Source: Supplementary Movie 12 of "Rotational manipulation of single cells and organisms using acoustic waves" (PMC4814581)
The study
The authors trap air microbubbles in rectangular sidewall cavities of a PDMS microchannel and make them oscillate with a piezoelectric transducer, to manipulate particles, cells and C. elegans.

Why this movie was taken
To follow a worm's orientation and place in the channel during acoustic excitation and after it is switched off. Transmitted-light view from above, no fluorescent marker. A levamisole-anaesthetised C. elegans (strain and stage not stated for this movie; probably wild type) lies along the channel beside the dark-edged bubbles in their cavities. The worm experiments were run without imposed flow. Scale bar 50 µm. The corner label reads 10 ms in the first frame and 70 ms in the last; it may be pulse duration rather than elapsed time. Frame interval is not stated.

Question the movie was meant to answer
What happens to the worm's orientation and position while the bubbles are driven, and when driving stops?

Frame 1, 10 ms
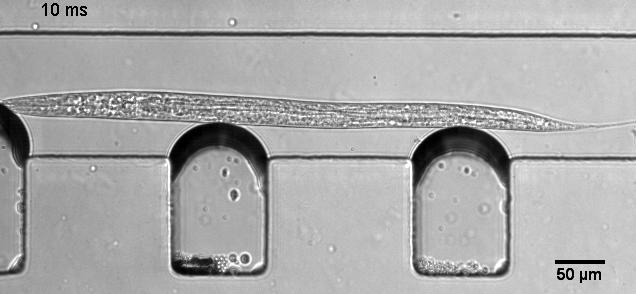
The subject is an anaesthetised nematode, a muscular tube of cuticle, hypodermis and body-wall muscle held stiff by internal pressure around the gut and developing gonad. C. elegans normally swims and crawls by alternating dorsal and ventral muscle contraction. Levamisole activates acetylcholine receptors on body-wall muscle and causes spastic paralysis (PMC5931475), so bending stops, and any movement here should come mostly from outside forces. When driven, the trapped bubbles should vibrate and stir the liquid into microstreaming vortices, while radiation forces can draw the body toward them. In related work this turns a worm about its long axis. The test is whether it rolls or shifts during driving, and whether it holds its new pose afterwards.

The worm now lies along the channel, its flank resting against or very near two bubble caps. Its body keeps a shallow, set curve: it arches ahead of the first bubble, sags toward the cavities between the two, and dips at the tail base, probably the shape in which paralysis fixed it. Its whip-like tail tapers away past the last bubble, so the head is probably the blunter end at the opposite bubble. At about 30 µm wide and over 600 µm long, it is probably a late larva, around L4. Refractile granules, probably gut granules and lipid droplets, and lengthwise streaks fill the body and can serve as natural landmarks for rolling. One frame cannot show whether driving has begun.

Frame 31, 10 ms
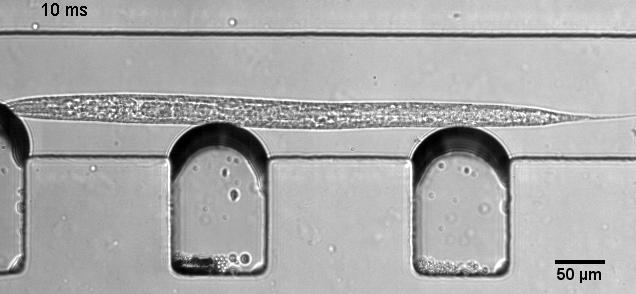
The worm is rolling about its long axis in short, regular steps while staying in place along the channel. Gut granules and lengthwise streaks are replaced by others as a new face of the body turns into view. The tail, which first dipped past the last bubble, swings into line with the trunk, and the mid-body undulation flattens as the fixed curve turns out of the image plane.

The bubbles show when they are driven: their edges soften and shift by less than 1 µm in a regular on-off rhythm, as expected of an interface vibrating too fast to resolve. Six such pulses occur in this interval, each two to three frames long with an equal rest, and the granules turn over mainly during them. If the 10 ms label is the pulse length, a frame is about 4 ms and the worm gets 10 ms on, 10 ms off.

Granules change along most of the trunk together, so the pressurised cuticle and contracted muscle seem to carry the torque as one stiff rod. Body-wall muscle normally bends a worm dorsoventrally rather than spinning it, and its action would not keep time with the bubbles. Microstreaming is the likely cause; a debris speck beside the first bubble drifts toward that bubble over the same pulses.

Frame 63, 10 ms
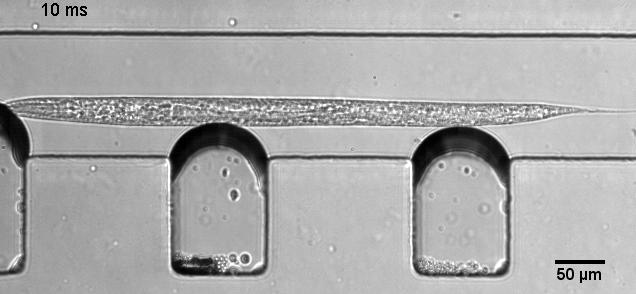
The worm keeps rolling about its long axis in steps, still held in place along the channel and close to the same two bubbles. Its remaining shallow sag between the bubbles levels out first and its tail comes into line. The trunk is then almost straight, yet its interior continues to change: a bright forked line near the first bubble appears and is lost, and an oblique border later comes into view along the mid-body. These are probably gut-lumen and gut or gonad edges passing through focus.

Continued turnover of landmarks beneath a nearly constant outline strengthens the case for axial rotation over muscle relaxation. A fixed curve held by paralysed muscle would look straight from above once rolled edge-on, although contact with the bubbles could also press it flat. The turning still comes in pulses: every time the bubble edges sharpen, the face nearly stops changing, and it turns again when they soften. The rests are only about two frames long, so pose-holding is seen here only over about 10 ms at a time. Streaming probably supplies the torque while attraction to the bubbles keeps the body alongside them. The direction of rotation is uncertain.

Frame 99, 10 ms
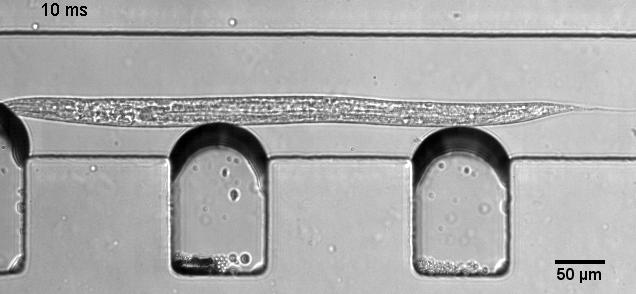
The worm carries its fixed body curve round as it rolls, and that curve is now returning to view with the opposite sense. The trunk between the two bubbles, which earlier sagged toward the cavities and then looked straight, gradually bows away from them. The tail base, which first dipped, now angles away from the bubble side. A set curve turned about half a revolution from its starting pose would look like this. Muscle relaxation, or flattening against the bubbles, would not predict a mirror-image bend, so both now fit less well.

The interior turns over in step: coarse granules along the mid-body give way to smoother lengthwise lines, probably gut or gonad borders, and a granule-poor rounded patch, possibly gonad, emerges ahead of the first bubble. An active bend could reverse the curve too, but not easily expose this new face. The worm stays beside the same bubbles without sliding along the channel.

This half turn has taken about twenty 10 ms pulses with equal rests, roughly 10° per pulse on average. The steps look smaller toward the end, as the reversed bow forms, than at the start.

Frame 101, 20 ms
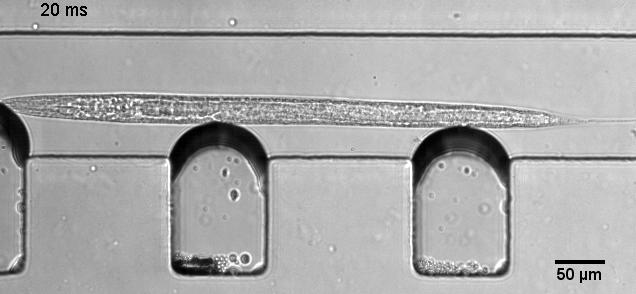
The worm is caught mid-pulse, still turning, and then appears at another roll angle as the label changes to 20 ms. Just before the change the bubble edges are softened by driving, and fine inner lines shift slightly while the outline holds, a few degrees of turn at most between two frames. At 20 ms the bow between the bubbles and the angled tail base are gone, and the trunk runs almost straight into the tail. Oblique borders near the tail give way to a granular core flanked by smoother margins, probably gut between body-wall layers.

A bright forked line beside the first bubble now lies near the bubble-side margin. In the earlier straight pose a similar line lay on the far side of the midline, and the granule pattern differs, so this is probably the opposite edge-on view of the same curve.

The abrupt change is a cut to a recording with longer pulses: the resting bubble edge also differs. Neither rotation speed nor direction can be read across it. The worm keeps its place along the channel beside the same bubbles, which fits rolling without appreciable net lengthwise displacement.

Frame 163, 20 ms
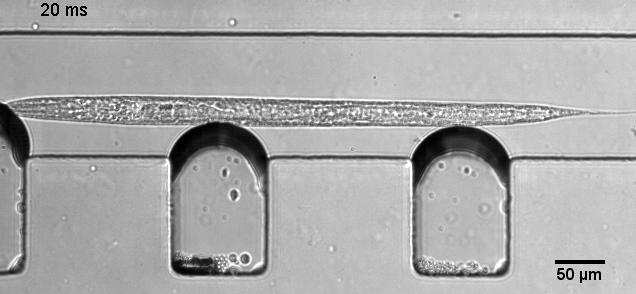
The worm rolls through roughly another half turn in larger steps, carrying its set curve from edge-on into profile and back to edge-on. The straight trunk sags toward the cavities between the two bubbles, much as in its starting pose, then levels out. The tail, blurred at first and so probably out of the focal plane, sharpens and swings away from the bubble side.

A forked line beside the first bubble drifts toward the bubble and is lost as the trunk sags; a similar line reappears as the trunk straightens and shifts the other way. If these are one internal border viewed from opposite sides, those opposing shifts are what axial rotation predicts.

Sag, then straightening with a forked line, repeats the earlier order and passes through the same faces in the same sequence, so the rotation sense is the same. The bubble edges now stay softened for five frames and sharp for five, twice as long as at 10 ms, and the body turns during the first and nearly stops during the second. Turning thus follows the drive, and the roll pose keeps through each 20 ms rest. The pressurised body still turns largely as a unit, without sliding along the channel.

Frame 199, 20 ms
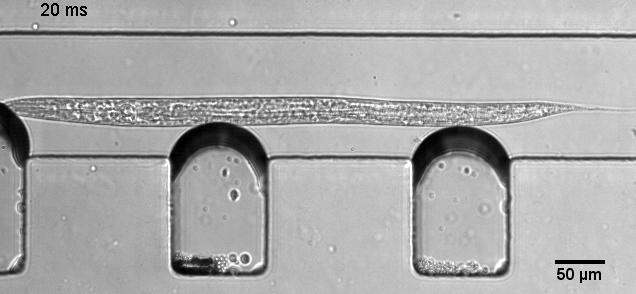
The worm's roll carries its fixed body curve from edge-on into the opposite profile. The trunk, almost straight at first, arches away from the cavities just past the first bubble and dips back toward the second, while the tail base angles away from the bubble side. Sag, straight, then reversed bow is the order seen at 10 ms, which strengthens the case for one repeated rotation sense and a curve held by paralysed muscle.

Inside the mid-body, scattered granules give way to lengthwise lines between granular rows, probably gut or gonad borders, as a new face turns into view. The change comes in three 20 ms pulses, each followed by a 20 ms rest in which granules and outline hold, before a fourth pulse begins. The rests coincide with sharp bubble edges and the turns with softened ones, so the worm stops because driving stops. With so little inertia in water, it halts within about a frame. It does not slide along the channel.

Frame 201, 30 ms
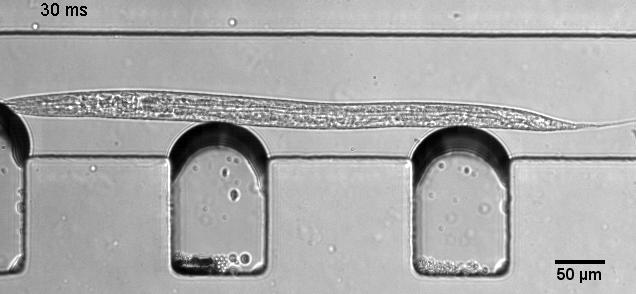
The worm is in mid-pulse as the 20 ms series ends, then appears in a different roll pose as the label changes to 30 ms. Just before the change its bowed outline holds while fine granular detail shifts. The bubble edges are softened by driving, so this is slow turning seen over only two frames, not rest, and it says nothing about pose-holding.

At 30 ms the bubbles are at rest, and the paralysed body shows the opposite profile of its set curve: the trunk arches ahead of the first bubble, sags between the two bubbles, and the tail base dips before its whip turns away. Long parallel lines, probably gut borders, replace granules above the second bubble, so a different face is in view. This pose and face closely match those early in the 10 ms series, so the curve has survived repeated rolling.

The jump is a cut between recordings, with the resting bubble edge also changed, so it gives no speed or direction. In the matched early 10 ms pose, body landmarks lie within about 1 µm of their present place along the channel, so repeated rolling has not slid the worm lengthwise.

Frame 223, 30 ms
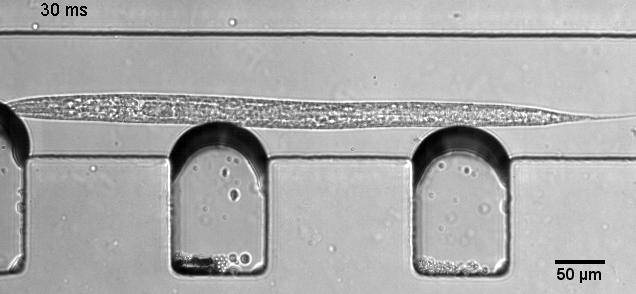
The worm rolls about a further quarter turn in two steps, taking its set curve from profile toward edge-on. The arch ahead of the first bubble and the sag beyond it become shallower, and the dipped tail base swings into line with the trunk. Near the tail, lengthwise lines give way to coarse granules and then to a granular core between smoother margins, probably gut between body-wall layers. Sag followed by straightening repeats the order seen at 10 and 20 ms, so the rotation sense is unchanged.

Partway through, the worm nearly stops for about seven frames: its tail outline and a bright granule at the body margin above the second bubble hold still before the face changes again. The bubble edges are sharp during this rest and softened during the turns on either side, so the body turns while driven and keeps its roll when driving stops. Viscous drag stops it soon after each pulse, and paralysed muscle adds no motion. The worm does not slide along the channel.

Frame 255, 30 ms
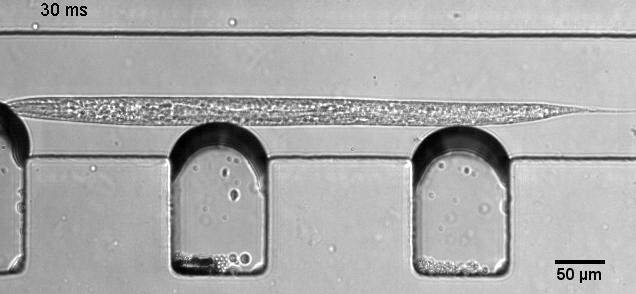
The worm continues its stepwise roll, bringing its set curve almost edge-on: the remaining sag between the two bubbles levels out, the trunk straightens and the dipped tail base rises into line. Beyond the first bubble, what seems to be one cluster of refractile granules, probably in the gut, crosses from the bubble side of the midline to the far side. A bright streak at the bubble-side margin appears and then moves slightly inward. Landmarks crossing within a nearly steady outline mean rotation, here only a fraction of a turn, but its sense stays unknown because the cluster's depth is unclear.

Twice the body barely changes for about seven frames, with granules and tail held, before a new face turns in. Both rests fall when the bubble edges are sharp, and all the turning falls when they are softened by driving. That ties the torque to the bubbles, probably through streaming. In the rests the body shifts only about 0.2 µm away from the bubbles, so drag holds the rigid, paralysed worm almost where the pulse left it. The tail taper does not shift along the channel.

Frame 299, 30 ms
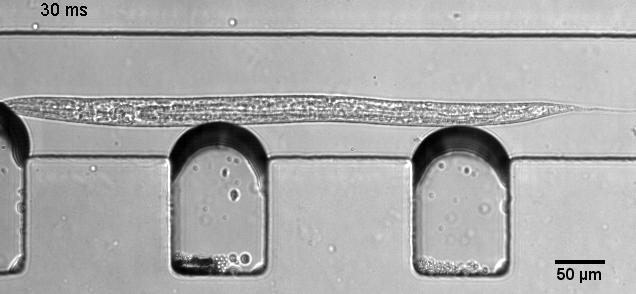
The worm rolls on past edge-on, bringing its fixed curve into the opposite profile. The straight trunk arches away from the cavities between the two bubbles, while the tail base angles away from the second bubble. This completes the same sag, straight, reversed-bow order for a third time, now at 30 ms, again favouring one rotation sense and a curve held by paralysed muscle.

Mid-body granules give way to lengthwise lines between granular rows, probably gut or gonad borders. Just ahead of the first bubble, a rounded, granule-poor outline emerges, much like the possible gonad patch seen at this stage at 10 ms. The return of both bend and internal landmark fits a rigid body turning as a unit better than renewed muscle bending.

The worm again turns in steps: three rests of about 30 ms, with outline and face held, separate the turns, and each rest matches sharp bubble edges while each turn matches softened ones. Streaming during the pulses remains the likely cause, with drag stopping the body between them. It stays beside the same bubbles.

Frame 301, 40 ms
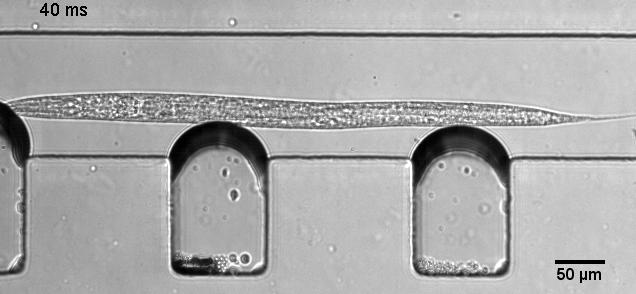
The worm is still being driven as the 30 ms series ends, then appears at a very different roll angle as the label changes to 40 ms. Just before the change its reversed bow, tail angle and mid-body lines look nearly constant. The bubble edges are softened, however, and the body is turning by a few degrees at most between these two frames, so this is no test of pose-holding.

At 40 ms, with the bubbles at rest, the trunk arches ahead of the first bubble and sags between the two, and the tail whip turns away from the bubble side. Scattered coarse granules replace much of the lined mid-body pattern, and the granule-poor patch is gone, so a different face is in view. The sag is shallower than at the 10 and 30 ms openings, and the face matches a stage one pulse into the 30 ms series. The set curve has again survived rolling, and this series starts somewhat farther round.

The jump is a cut between recordings, with the resting bubble edge also changed, so it gives no speed or direction. The tail taper begins perhaps 10 µm farther along than just before the cut. Landmarks along the trunk lie where they did in the matched 30 ms pose, so that is a change of tail angle with roll, not a slip.

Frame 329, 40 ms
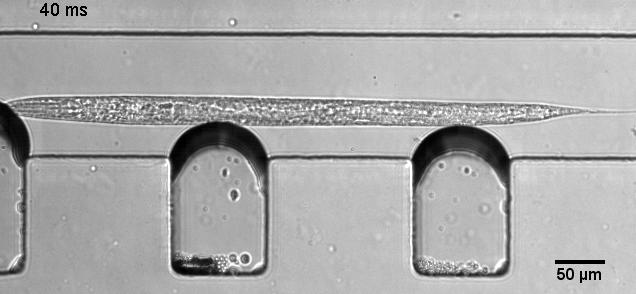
The worm rolls in steps from a sagging profile to nearly edge-on, taking its fixed body curve out of view. The sag between the two bubbles levels out and the tail swings into line with the trunk, the same sag-then-straight order that followed this pose in the earlier series.

A refractile granule cluster beyond the first bubble, probably in the gut, starts near the bubble-side margin and moves to about the midline. It then holds there for about 40 ms while the outline, the tail and a forked line above the first bubble also stay put. The face then changes again: the forked line fades and the granules appear to lie farther from the bubbles. This drift matches the 30 ms series, so the rotation sense is repeatable, although the cluster's depth is unknown and the sense itself cannot be named.

The hold falls exactly while the bubble edges are sharp, and the turns while they are softened, so the torque comes and goes with the bubble drive and drag stops the paralysed body in between. The worm stays beside the same bubbles, with no clear lengthwise slide.

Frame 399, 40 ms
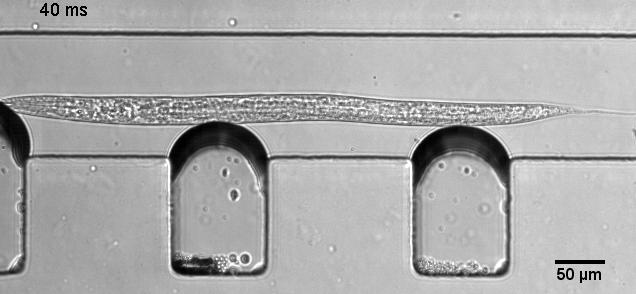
The worm rolls past edge-on in short steps, carrying its fixed curve into the opposite profile. The trunk, almost straight at first, arches away from the cavities between the two bubbles, then dips toward the second, while the tail base angles away from the bubble side. This is the fourth series with the same sag, straight, reversed-bow order, and the internal faces appear in the same sequence too, so the rotation sense is repeatable.

Mid-body granules give way to lengthwise lines between granular rows, probably gut or gonad borders, and the rounded, granule-poor patch ahead of the first bubble briefly reappears. Three times the outline and face nearly hold for about 40 ms before a further turn, and a fourth hold closes the interval. Each hold coincides with sharp bubble edges and each turn with softened ones. In the holds the body creeps away from the bubbles by about 0.2 to 0.6 µm, and the next pulse starts with a small jerk back toward them. Radiation force or streaming therefore probably presses the worm against the bubbles while also turning it.

The tail taper seems to retreat roughly 10 µm toward the head as the bow returns. Landmarks along the trunk match the same pose at 30 ms to within 1 µm, so this is the tail's angle changing with roll, not a slide.

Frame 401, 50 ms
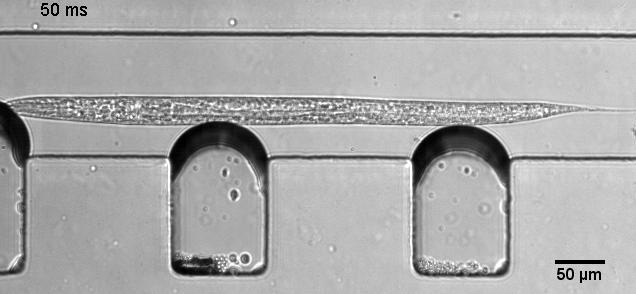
The worm is at rest as the 40 ms series ends, then appears in a nearly edge-on roll pose at 50 ms. Before the label changes, its reversed bow, angled tail base and mid-body lines between granular rows all hold, and the bubble edges are sharp. A paralysed body halted by drag stays like this without torque, here at the end of a rest lasting several frames.

At 50 ms the trunk runs almost straight into the tail whip, and the arch between the bubbles is gone. Fine lines that converge just beyond the first bubble, probably gut or gonad borders, replace the earlier granular rows, so a different face is in view. This is the straight pose that the earlier series passed through between sag and reversed bow, and its granules match that stage at 40 ms almost exactly. The straight opening at 20 ms looked similar in outline but showed the opposite edge-on face.

The jump is a cut, with unrecorded turning or repositioning possible between recordings, so it gives no speed or direction. The worm remains beside the same bubbles, with trunk landmarks within about 1 µm of where they lay in the matched 40 ms pose.

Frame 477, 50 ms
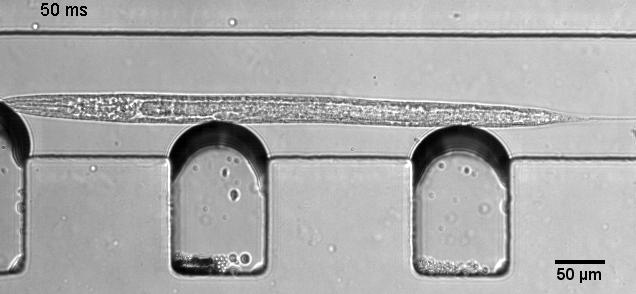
The worm rolls in discrete steps through the reversed profile of its set curve and out the far side, a stage the earlier series did not clearly show. The nearly straight body holds at first. Then the trunk arches away from the cavities between the bubbles and the tail base angles away. After another near-hold the bow deepens, and that pose holds too.

In the last step the arch flattens and the tail drops toward the bubble side. The interior does not return to its opening pattern: a rounded, granule-poor outline, possibly gonad, emerges ahead of the first bubble, with a bright border behind it. A new face favours continued rolling to the opposite edge-on pose over turning back or muscle relaxation.

The three turns coincide with three periods of softened bubble edges, each about 50 ms, and the holds with sharp edges between them. Longer pulses turn the worm farther per step: a few tens of degrees here, against roughly 10° at 10 ms. During the holds the body drifts up to about 1 µm away from the bubbles and is jerked back when driving restarts, but its roll pose keeps. Trunk landmarks do not slide along the channel.

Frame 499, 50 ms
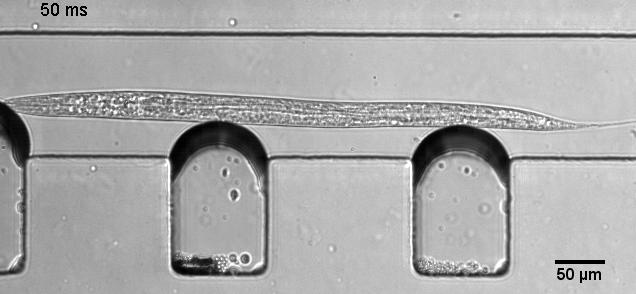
The worm continues its roll through edge-on and into the sagging profile, completing the part of the cycle that only the start of the 20 ms series had shown. After a hold of about 50 ms, in which outline and granules barely change and the bubble edges are sharp, driving resumes and the last of the bow between the bubbles levels out. The trunk then arches ahead of the first bubble and sags beyond it, while the tail base dips and its whip turns away.

The granule-poor outline ahead of the first bubble gives way to coarse granules, and long parallel lines, probably gut or gonad borders, fill the mid-body. Because this edge-on passage showed a different face from the 50 ms opening, continued turning fits better than rolling back. The pose and face match the start of the 10 ms series and come close to the 30 ms opening, as expected of a stiff, paralysed body that has come round to where the first series began.

The hold followed by quick turning again follows the drive. Trunk landmarks lie within about 2 µm of their place in the matching 10 ms pose, so rolling has brought no lasting slip; the apparent shift of the tail taper comes from its angle.

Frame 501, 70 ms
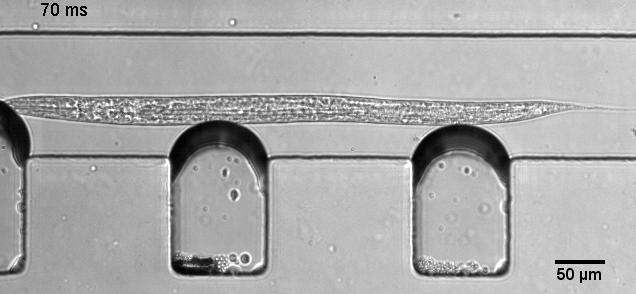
The worm is still turning under drive as the 50 ms series ends, then appears roughly half a turn away in roll as the label changes to 70 ms. Before the change, its sagging profile and dipped tail base look constant because a curve seen in full profile changes outline least. The trunk granules are shifting, however, and the bubble edges are softened, so this is not a rest.

At 70 ms, again in mid-pulse, the same set curve shows its opposite side, though shallowly: the trunk bows slightly away from the cavities between the bubbles and the tail base angles away from the bubble side. The mid-body pattern differs, with lengthwise lines between granular rows, probably gut or gonad borders. This opening pose matches the early reversed bow of the 50 ms series, so a fixed curve still explains it better than new bending.

The label skips 60 ms and the resting bubble edge also changes, so this is a cut between recordings, giving no speed, direction or test of pose-holding. Trunk landmarks lie within about 1 µm of where they were in the matched 50 ms pose, so the worm has kept its place beside the same bubbles.

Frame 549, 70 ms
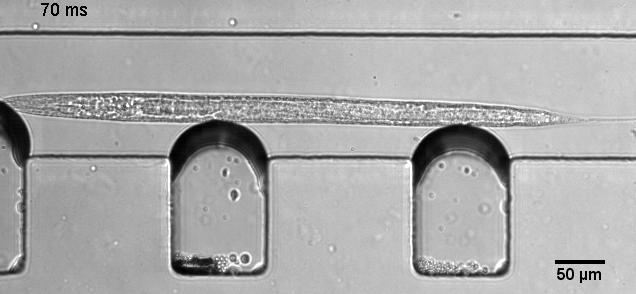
The worm rolls in two steps with a hold between them, carrying its set curve out through the deeper reversed profile and on to nearly edge-on. The bow away from the cavities first sharpens between the bubbles, and a rounded, granule-poor outline, possibly gonad, appears ahead of the first bubble. Outline and granules then barely change for about 70 ms. In the next step, a single pulse, the bow flattens, the tail drops toward the bubble side and the trunk straightens, about a quarter turn.

Mid-body granular rows give way to a finer granular core between smoother margins, probably gut between body-wall layers. A forked line appears at the bubble-side margin beside the first bubble, probably a gonad or gut border. The order of bow, hold and flattening repeats the 50 ms series, which supports the same rotation sense and a curve held by paralysed muscle.

The bubble edges are sharp throughout the hold and softened throughout both turns, so turning follows the drive. During the hold the whole body drifts about 1.3 µm away from the bubbles without a visible change of face. When driving restarts it is jerked back about 0.7 µm toward them in the first two frames and then rolls. Attraction to the bubbles and torque thus act together. The worm stays beside the same bubbles without a clear lengthwise slide.

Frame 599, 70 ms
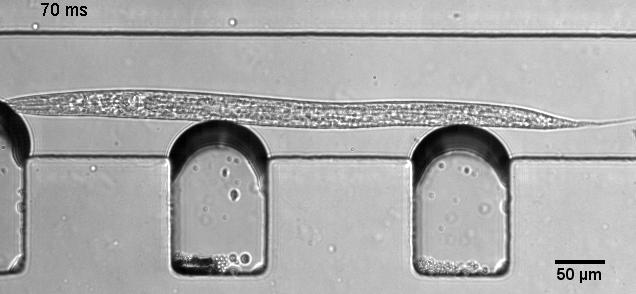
The worm holds edge-on through a rest, rolls into the sagging profile of its set curve during one pulse, then comes to rest again. At first its straight outline barely changes, with only slight shifts around the forked line beside the first bubble as the body drifts nearly 1 µm away from the bubbles. The forked line is then lost as the trunk arches ahead of that bubble and sags beyond it, and the tail base dips while its whip turns away. Inside the sagging mid-body, the finer core gives way to lengthwise lines, probably gut or gonad borders, then to rows of coarse granules.

That last change of face comes with little change in outline. A rigid curve turning through full profile would do this, because its projection varies least there; new muscle bending would not readily expose different granules.

Both rests fall while the bubble edges are sharp, and the turn while they are softened. Debris specks beside the first bubble also lie still during the rests, so the stirring stops with the drive and drag then holds the paralysed body where the pulse left it. Trunk landmarks in the sagging pose match the 50 ms series to within 1 µm lengthwise, so rolling brings no lasting slide.

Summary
The worm behaved as a stiff, passive rod that rolled about its long axis beside the bubbles, turning only while they were driven. Cuticle under internal pressure and levamisole-contracted muscle probably held its shape. Drive can be read from the bubbles: their edges soften and shift by less than 1 µm in equal on and off periods that lengthen in proportion to the label. The labels (10–50 and 70 ms) are therefore almost certainly pulse lengths, which makes a frame about 4 ms and each recording about 0.4 s. This fits the paper's description of stepwise rotation of an L4 worm by pulses of up to 70 ms. Streaming probably supplied the torque; a few debris specks beside the first bubble shift while it is driven and lie still in the long rests.

At 10 ms the trunk sagged between the bubbles, then straightened and bowed the opposite way as new granules and gut or gonad borders turned into view. The 20, 30 and 40 ms series passed through the same faces in the same order; the 20 ms series began at the opposite edge-on face, just before the sag. The 50 and 70 ms series carried on from reversed bow through that face to the sag, so together the series cover a full turn in one sense. Label changes are cuts between recordings, where the resting bubble edge also changes.

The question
While the bubbles are driven, the worm rolls: about half a turn or slightly more per recording, or roughly 1° per millisecond of driving on average. That is about 10° per 10 ms pulse and several tens of degrees per 50 or 70 ms pulse. Its position hardly changes. In matching poses across the recordings, trunk landmarks lie within about 2 µm along the channel; larger shifts of the tail taper come from its angle changing with roll.

When driving stops, rolling stops within about a frame and the worm keeps its face through rests of 10 to 70 ms. It drifts slowly away from the bubbles, up to about 1.3 µm in the longest rests, and is jerked part of the way back when driving restarts. Holding for longer than about 70 ms is not tested, and the absolute rotation sense cannot be read from one focal plane.

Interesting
1. The set curve survives repeated rolling, from the 10 ms to the 70 ms sag. Levamisole, which causes spastic paralysis in C. elegans (PMC5931475), may lock in unequal dorsal and ventral contraction, or the cuticle may hold the bend. I am sure of the curve, unsure of its cause. Labelling vulval or ventral-cord cells would give its plane; a different paralytic, or levamisole-resistant *unc-29* mutants immobilised another way, would test the muscle's role.

2. Landmarks change together along the trunk, without obvious twisting, even in the sudden starts. Internal pressure and cuticle may give high torsional stiffness, or torque may be evenly spread between bubbles. I am moderately sure, since small twists could be missed. Tracking fluorescent seam-cell nuclei from head to tail would measure twist, and cuticle-collagen mutants would test the cuticle.

3. The worm seems to turn more slowly approaching the reversed bow than around the sag. A bent body may sit differently in the vortices and against the bubbles as it rolls. I am moderately sure, because the angle is judged from the outline. Rolling a straighter worm beside the same bubbles would test it.

4. A rounded, granule-poor patch ahead of the first bubble returns at similar roll stages (10, 30, 40, 50 and 70 ms). It may be gonad displacing granular gut, which could help stage the worm. Its identity is a guess; a germline or gonad-sheath reporter imaged during rolling would test it.

